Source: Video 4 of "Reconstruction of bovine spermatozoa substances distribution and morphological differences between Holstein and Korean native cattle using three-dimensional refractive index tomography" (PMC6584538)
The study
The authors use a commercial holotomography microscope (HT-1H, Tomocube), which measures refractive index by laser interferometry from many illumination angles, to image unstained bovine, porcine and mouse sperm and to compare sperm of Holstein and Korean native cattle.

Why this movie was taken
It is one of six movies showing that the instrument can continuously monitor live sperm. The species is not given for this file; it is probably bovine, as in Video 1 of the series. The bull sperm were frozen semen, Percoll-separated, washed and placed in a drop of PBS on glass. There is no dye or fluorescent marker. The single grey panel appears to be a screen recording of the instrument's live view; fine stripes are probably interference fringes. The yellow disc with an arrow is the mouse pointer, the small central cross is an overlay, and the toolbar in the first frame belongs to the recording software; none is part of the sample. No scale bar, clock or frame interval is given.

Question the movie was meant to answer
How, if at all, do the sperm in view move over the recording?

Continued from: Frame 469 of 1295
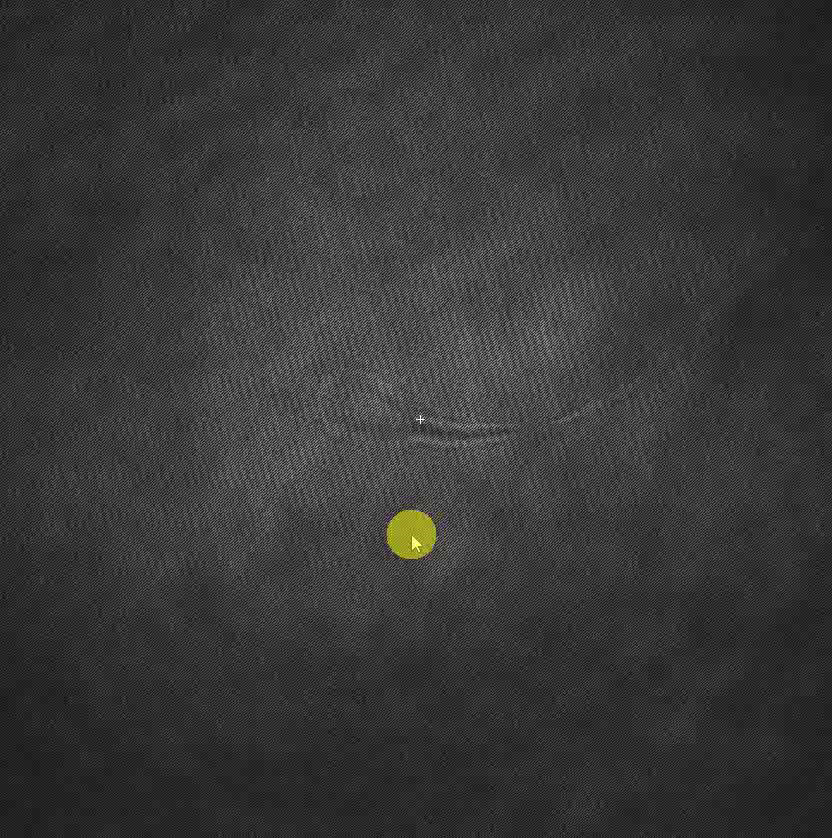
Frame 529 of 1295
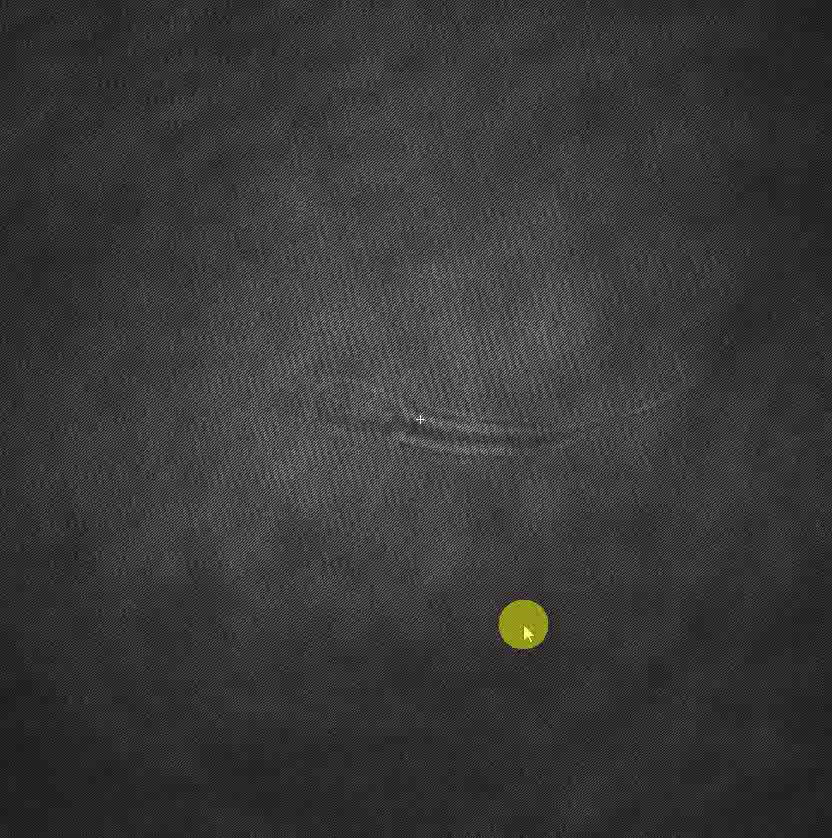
The mid-field sperm stays in place and pivots only slightly, with neither a forward run nor a repeating beat. Its neck stays close to the same spot, while the stretch behind it goes from nearly level to gently sloping and the outer tail settles lower by about a quarter of a head length. The change is gradual and one-way, and the bowl-shaped bend persists. A motile bull sperm would normally complete many strokes in seconds, so this looks more like slow turning or drift of a stiff or very weakly active cell, perhaps held near the head. The tail bending I inferred earlier is therefore not supported here, although sampling could hide fast strokes.

The midpiece now stands out over a longer length, roughly one and a half head lengths, close to the proportion known for bull sperm. Its mitochondrial sheath thickens it and raises its refraction, but the gain in sharpness probably reflects tilt or focus, not any change in the mitochondria. The head remains a faint, broad oval, with no clear roll.

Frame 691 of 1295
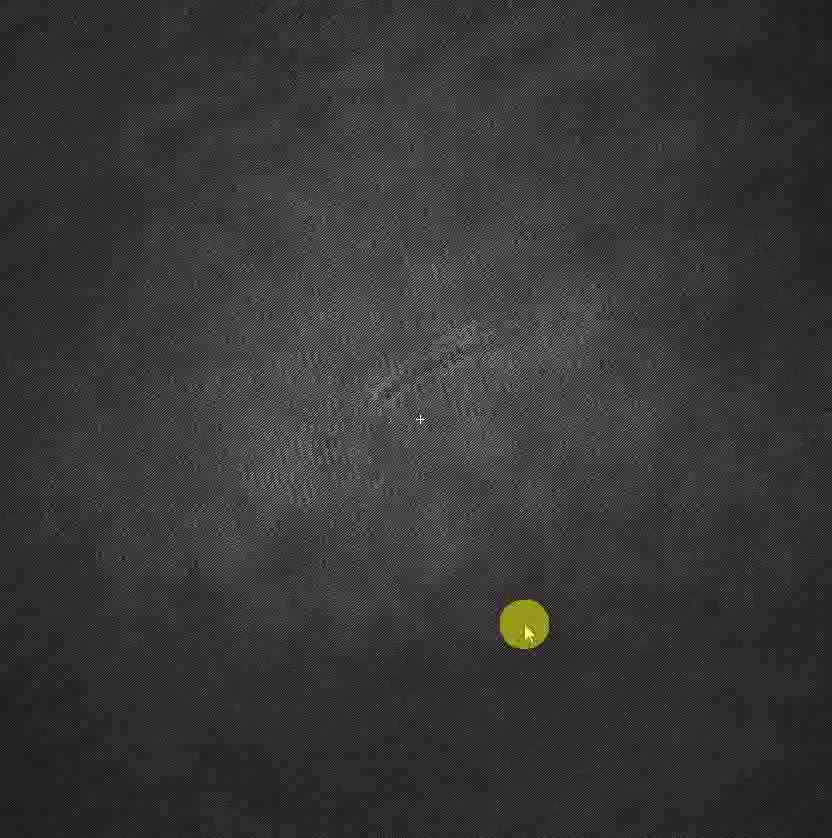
The mid-field sperm rolls again, and its bend flips, so it is less inert than the slow pivot of my last note suggested. Its broad, faint head narrows to a sharp, strongly refracting rod, as a flat head seen edge-on would, then broadens and fades. Meanwhile the bowl-shaped arc straightens and becomes a dome, with the head angled down from the midpiece. The arc looks straight during the edge-on stretch and reversed after it, which a half-turn of a stiff, curved cell explains simply; the dome begins while the head is still narrow, so some dynein-driven bending, or a bend slightly out of the head's plane, remains possible. The cell gains no ground: it shifts by about two-thirds of a head length toward its tail side, which may be a stage shift, and finally its midpiece lies steeper and most of it dissolves, probably through tilt or depth.

A second sperm crosses the field's far corner. Its body travels about two and a half head lengths along its own long axis in roughly 0.6 seconds, while the mid-field cell moves by less than a fifth of a head length. Neither stage movement nor a shared drift can do that, so the neighbour is probably swimming, at about four head lengths per second.

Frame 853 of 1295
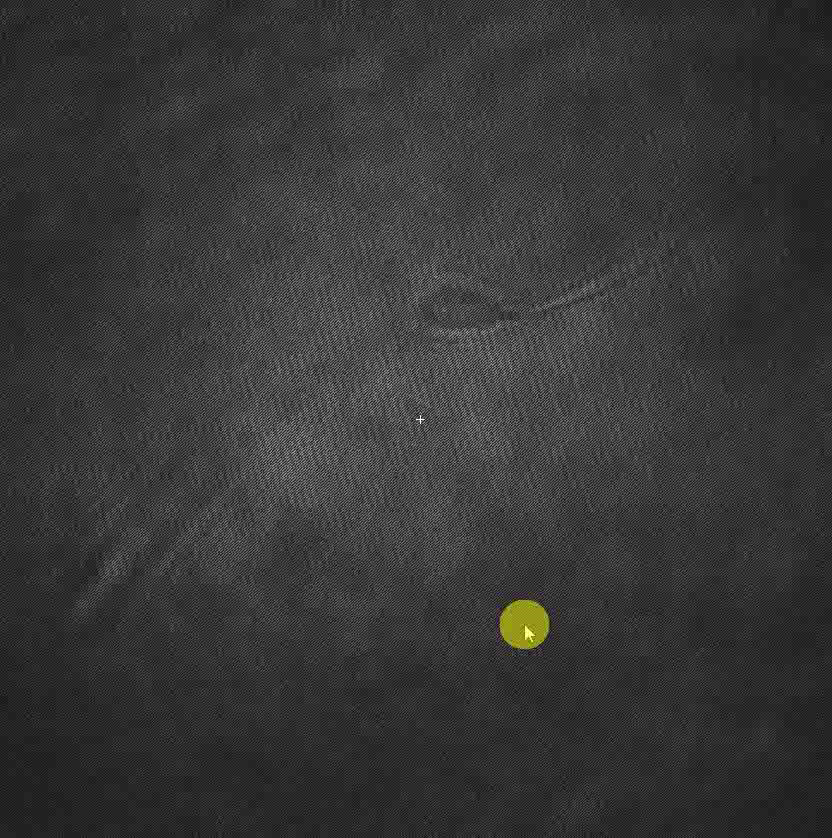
The mid-field sperm rolls and swings its head near one spot while another sperm swims right past it. A strongly refracting, striped body enters from the far corner as a new reference; it lies on the opposite side of the mid-field cell from the early edge body, so it is probably a different object. At first both shift together by nearly equal amounts, so stage movement explains the early displacements. Then the reference stays still, and the sperm's neck stays nearly in place, while the front of its head lifts by about half a head length.

The head goes from broad to a narrow rod and back to broad, as a flat head would in rolling, and the earlier dome straightens and then becomes a bowl-shaped arc. The reversal again comes with an edge-on head, so a fixed bend turning over fits well, though dynein-driven bending is not excluded. In mouse sperm, tethering at the base of the head prevents rolling (PMC4354980), so a rigid attachment there is unlikely.

The passing sperm enters beyond the pointer, goes by close to the mid-field cell and leaves at the opposite corner, covering eight to nine head lengths in about 1.8 seconds. It travels head first and its tail is nearly straight, then gently curved, then hooked, so its axoneme is clearly beating. At roughly five head lengths per second, or about 45 µm/s for a 9 µm bull head (PMC9832681), it swims progressively. Part of the mid-field cell's swing coincides with this passage, so flow or contact may have helped.

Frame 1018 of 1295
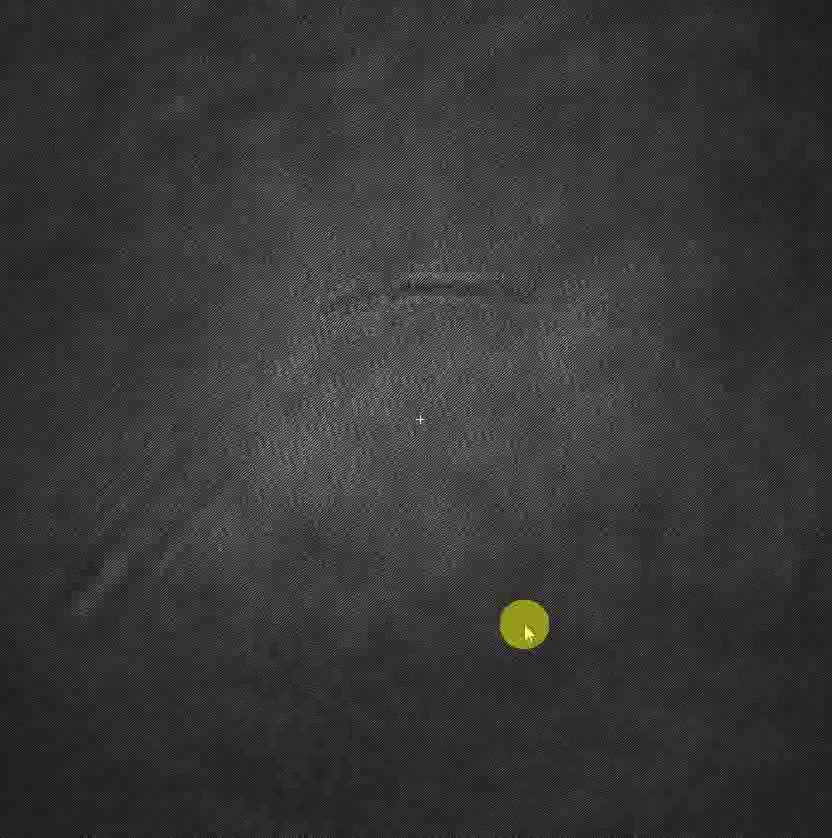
The mid-field sperm creeps head first, at last against a usable reference: its neck advances by slightly more than a head length in about eight seconds while the striped body keeps its place. A stage shift cannot do this. Weak flagellar thrust is possible, but so is slow local flow past a stuck cell. As focus changes, the reference resolves into a sperm itself, with a slim head and a long, straight tail that stays still for about five seconds, so it is probably immotile and stuck. Its tail reaches close to the front of the mid-field cell, so contact between the two is possible.

The bowl-shaped arc straightens and becomes a dome, with the tail swinging from rising to sloping away. It is nearly straight while the head is a narrow rod, so a curved cell rolling over explains this reversal more simply than alternating dynein activity. The mid-field blurring coincides with the reference sharpening, so it is mostly refocusing.

Two other sperm swim through. One enters at the side, turns along the edge of the field and leaves head first, covering about four head lengths in 1.2 seconds. The other enters with a recognisable head and tail, crosses the whole field and passes the reference, going about six head lengths in 1.2 seconds. They travel in different directions while both local cells stay, so bulk flow cannot carry them. The mid-field cell moves more than twenty times more slowly.

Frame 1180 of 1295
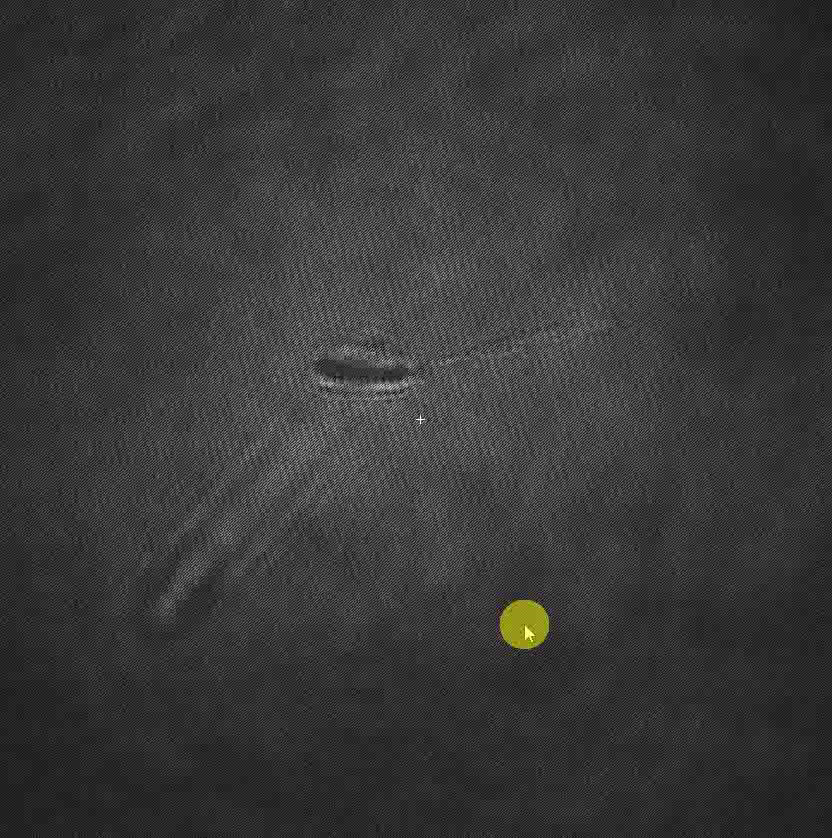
The mid-field sperm turns, rolls and edges forward while staying local, so it is at most weakly active and not progressively motile. At first, while the striped reference stays still, its head pitches down by about half a head length and its neck advances. Reference and sperm then jump back and forth together, consistent with stage movement. Relative to the reference, the neck ends slightly more than one head length away, headward and to one side, mostly gained early. Weak thrust fits, though local flow could contribute.

The head first shows its broad, low-contrast face, then late in the interval becomes a narrow, strongly refracting rod. A roll onto its edge explains this: light now crosses the chromatin-packed head along its width, so it is delayed more.

The dome straightens into a shallow bowl, with the tail rising from a nearly level head. As in each earlier reversal, the change comes while the head passes through its edge-on view. A fixed bend turning over with the cell is therefore the better reading; alternating dynein activity would not have to keep step with the roll. No regular beat is resolved.

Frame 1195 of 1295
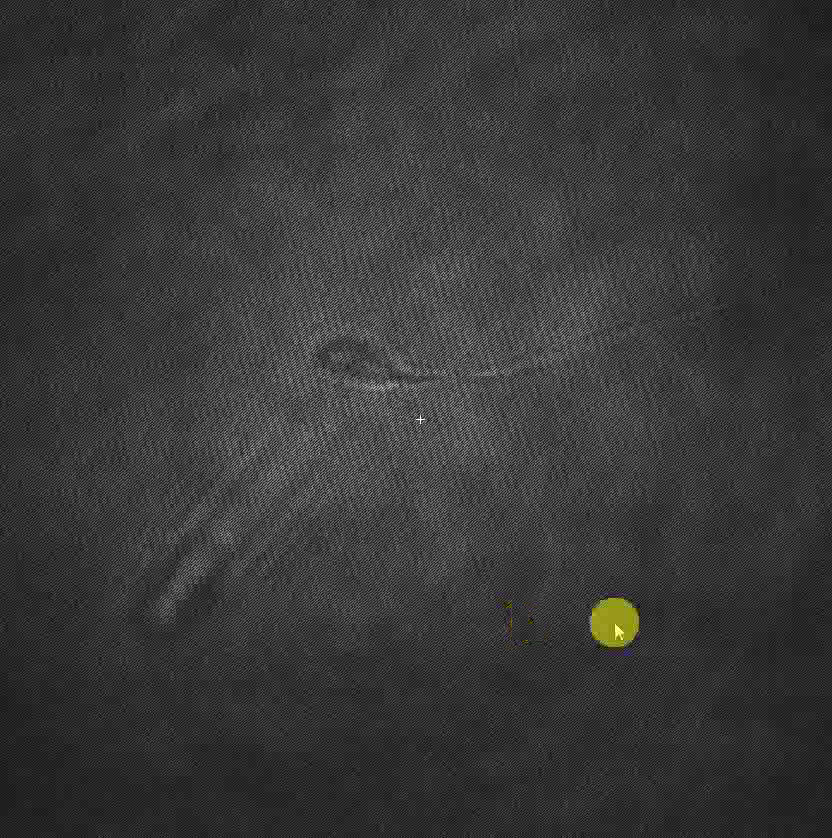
The mid-field sperm rolls from its edge onto its broad face without gaining ground. Its head starts as a strongly refracting rod, quickly loses contrast, then widens steadily into an oval about half as broad as it is long, close to the known proportions of a bull sperm head. The striped reference keeps its place and focus, so refocusing cannot explain this. The front of the head and the neck stay nearly fixed, so the roll is not coupled to forward swimming here.

The bowl-shaped arc deepens as the head turns: the midpiece now leaves the neck almost level before the tail rises, and the tail can be followed farther out, probably because it lies closer to the focal plane. A fixed bend in the head's plane would look flatter edge-on and deeper face-on, so this deepening needs no new dynein stroke. The roll itself could come from weak out-of-plane beating, which turns swimming sperm in general, but flow past a stuck reference remains possible.

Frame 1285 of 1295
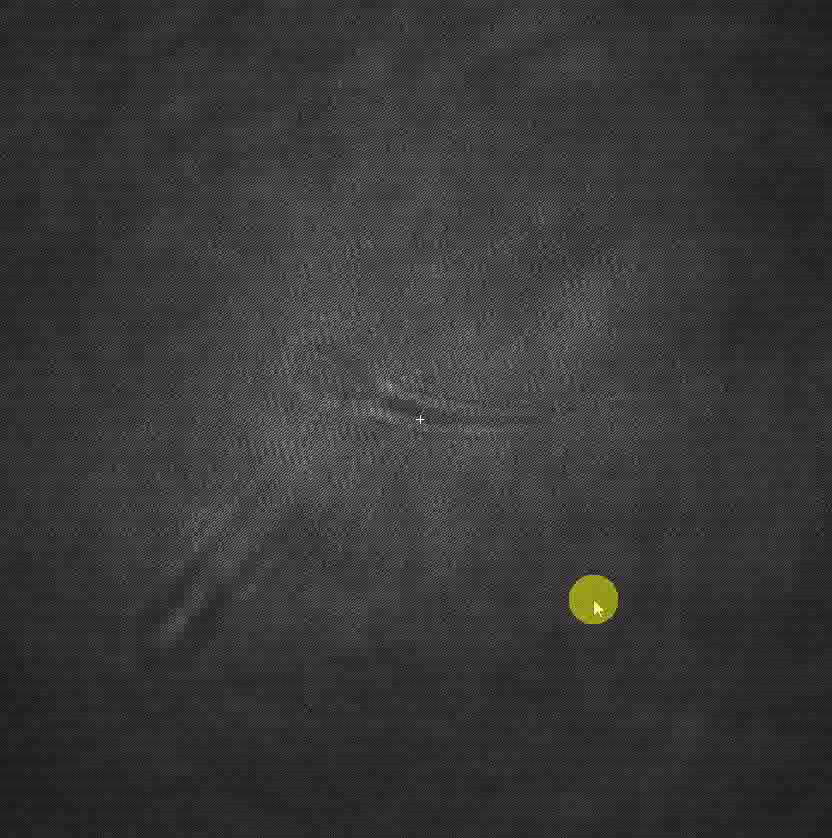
The mid-field sperm pivots near its neck instead of swimming, while its head loses contrast. While the striped reference keeps its place and focus, the neck barely shifts. The front of the head lifts and the midpiece tilts from nearly level to sloping away, so this slow turn is the cell's own. The head fades to a broad, faint outline before the reference changes, whereas the midpiece grows stronger and longer. The flat head is therefore probably face-on and tilted out of focus, with the mitochondria-wrapped midpiece nearer the focal plane.

Late on, reference and sperm shift the same way and the reference's pattern changes, so stage movement and refocusing explain much of that step. Neither can level the midpiece in the plane, which it does; this partial swing back fits weak dynein-driven bending, though flow or tumbling remains possible. Overall, this cell rolls, turns and creeps locally, with no regular beat resolved and no progressive swimming.

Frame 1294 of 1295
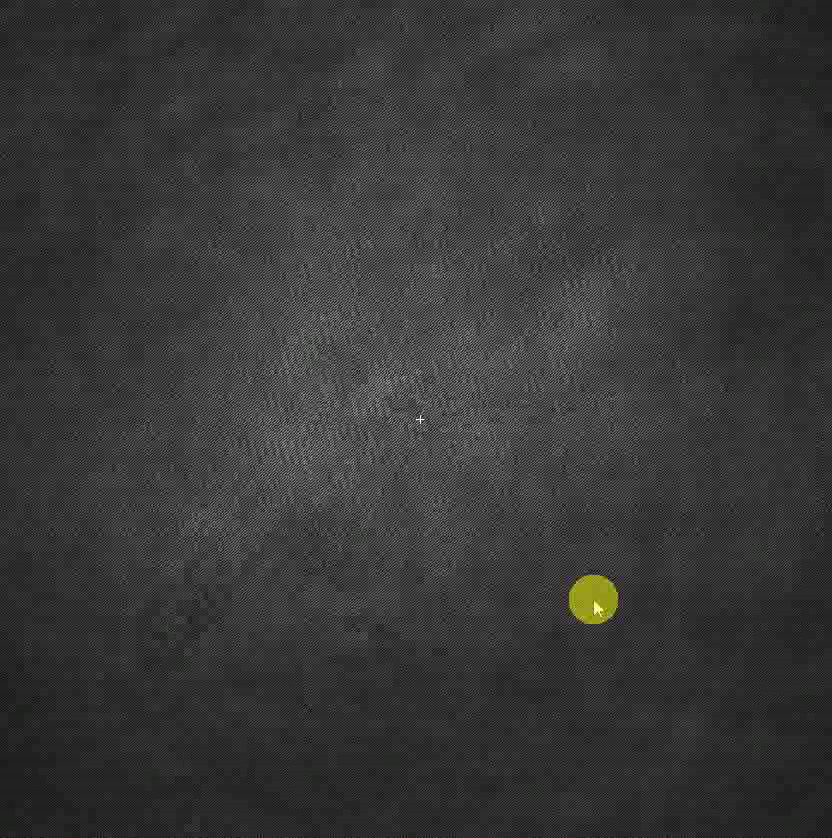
The mid-field sperm is carried out of its spot by stage movement, most likely, and not by its own flagellum. Its faint, broken trace moves steadily sideways, almost at right angles to the head-to-tail axis, by about two head lengths before it can no longer be followed. The striped reference's trace moves the same way by a similar amount. Two cells lying at different angles would hardly swim off together, although bulk flow could also carry both. The outlines left at their old positions are compression residue, so the fading does not show lysis or a change in refractive index.

No tail shape can be read, so this interval adds nothing about dynein activity. Over the whole recording, this probably bovine sperm rolls slowly, pivots and creeps by about a head length against the reference, which suggests weak flagellar activity at most. Its bend reverses only as the head turns through its edge, so a stiff, curved cell rolling over is likely. The recording is redrawn too coarsely to show a normal fast beat. Cryodamage or substrate-free PBS might explain the weakness, but the movie cannot test either. Other sperm swam past at several head lengths per second in the same drop, so poor motility does not apply to the whole sample.

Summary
A sperm moves when dynein slides the doublets of its axoneme and bends the tail; in swimming cells this drives thrust and rolling. Here refractive index alone shows one probably bovine sperm, with a dense flat head, midpiece and faint tail. The recorder's clock implies about 20 frames per second, so the movie lasts roughly 65 seconds, but the picture is fully redrawn only about every 0.6 seconds. By frame 190 the head had turned from broad to edge-on and its bowl-shaped arc had become a dome; the arc was a bowl again by 379, a dome by 691, a bowl by 853, a dome by 1018 and a bowl by 1195, each time as the head rolled through its edge. Some jumps around frames 286–469 were probably stage movement. Against a still reference, which is itself a probably immotile sperm, the cell crept about a head length between 853 and 1018 and edged forward again before 1180. At 1294 cell and reference slid away together, most likely with the stage. Meanwhile other sperm swam through (637–658, 793–853, 937–973, 949–991), at roughly three to five head lengths per second.

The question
The movie answers partly: sperm in one field move very differently. The mid-field sperm rolls slowly about its long axis, one half-turn in very roughly ten seconds, pivots its head and creeps about one head length in eight seconds, near 1 µm/s if the head is 9 µm long. The reference sperm's tail stays straight and still. Passing sperm travel head first in different directions while both of these stay put, so they swim progressively, at about 30–50 µm/s on the same assumption. Displacements at 286, 289, 469 and 1294 are better explained by stage movement. No regular beat is resolved in the mid-field cell, but redrawing is too coarse to see or exclude a fast one, and no beat frequency can be given.

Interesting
1. The arc reverses six times, and every reversal comes as the head passes through its edge-on view. This favours a fixed bend in the head's plane turning over with the cell, not alternating dynein activity; I am fairly confident. Fast imaging with three-dimensional tail tracing would test it, with demembranated or immotile cells as a control.

2. The cell rolls with almost no advance (301, 1195). In freely swimming bull sperm a helical tail wave rotates the cell (PMC4667638); a weak remnant of that wave, flow, or contact with the reference's tail could act here. I am sure of the rolling and unsure of its cause. Tracer beads would reveal flow, and adding energy substrate, calcium and bicarbonate would test whether thrust recovers.

3. Vigorous swimmers share the drop with a sluggish cell and a still one, so PBS and the optics alone do not stop swimming. Uneven survival of freezing is a plausible cause, but my confidence in it is low; age, surface contact or a pre-existing tail defect could do the same. Tracking many cells before and after freezing, with membrane-integrity and mitochondrial-potential dyes, would test it.

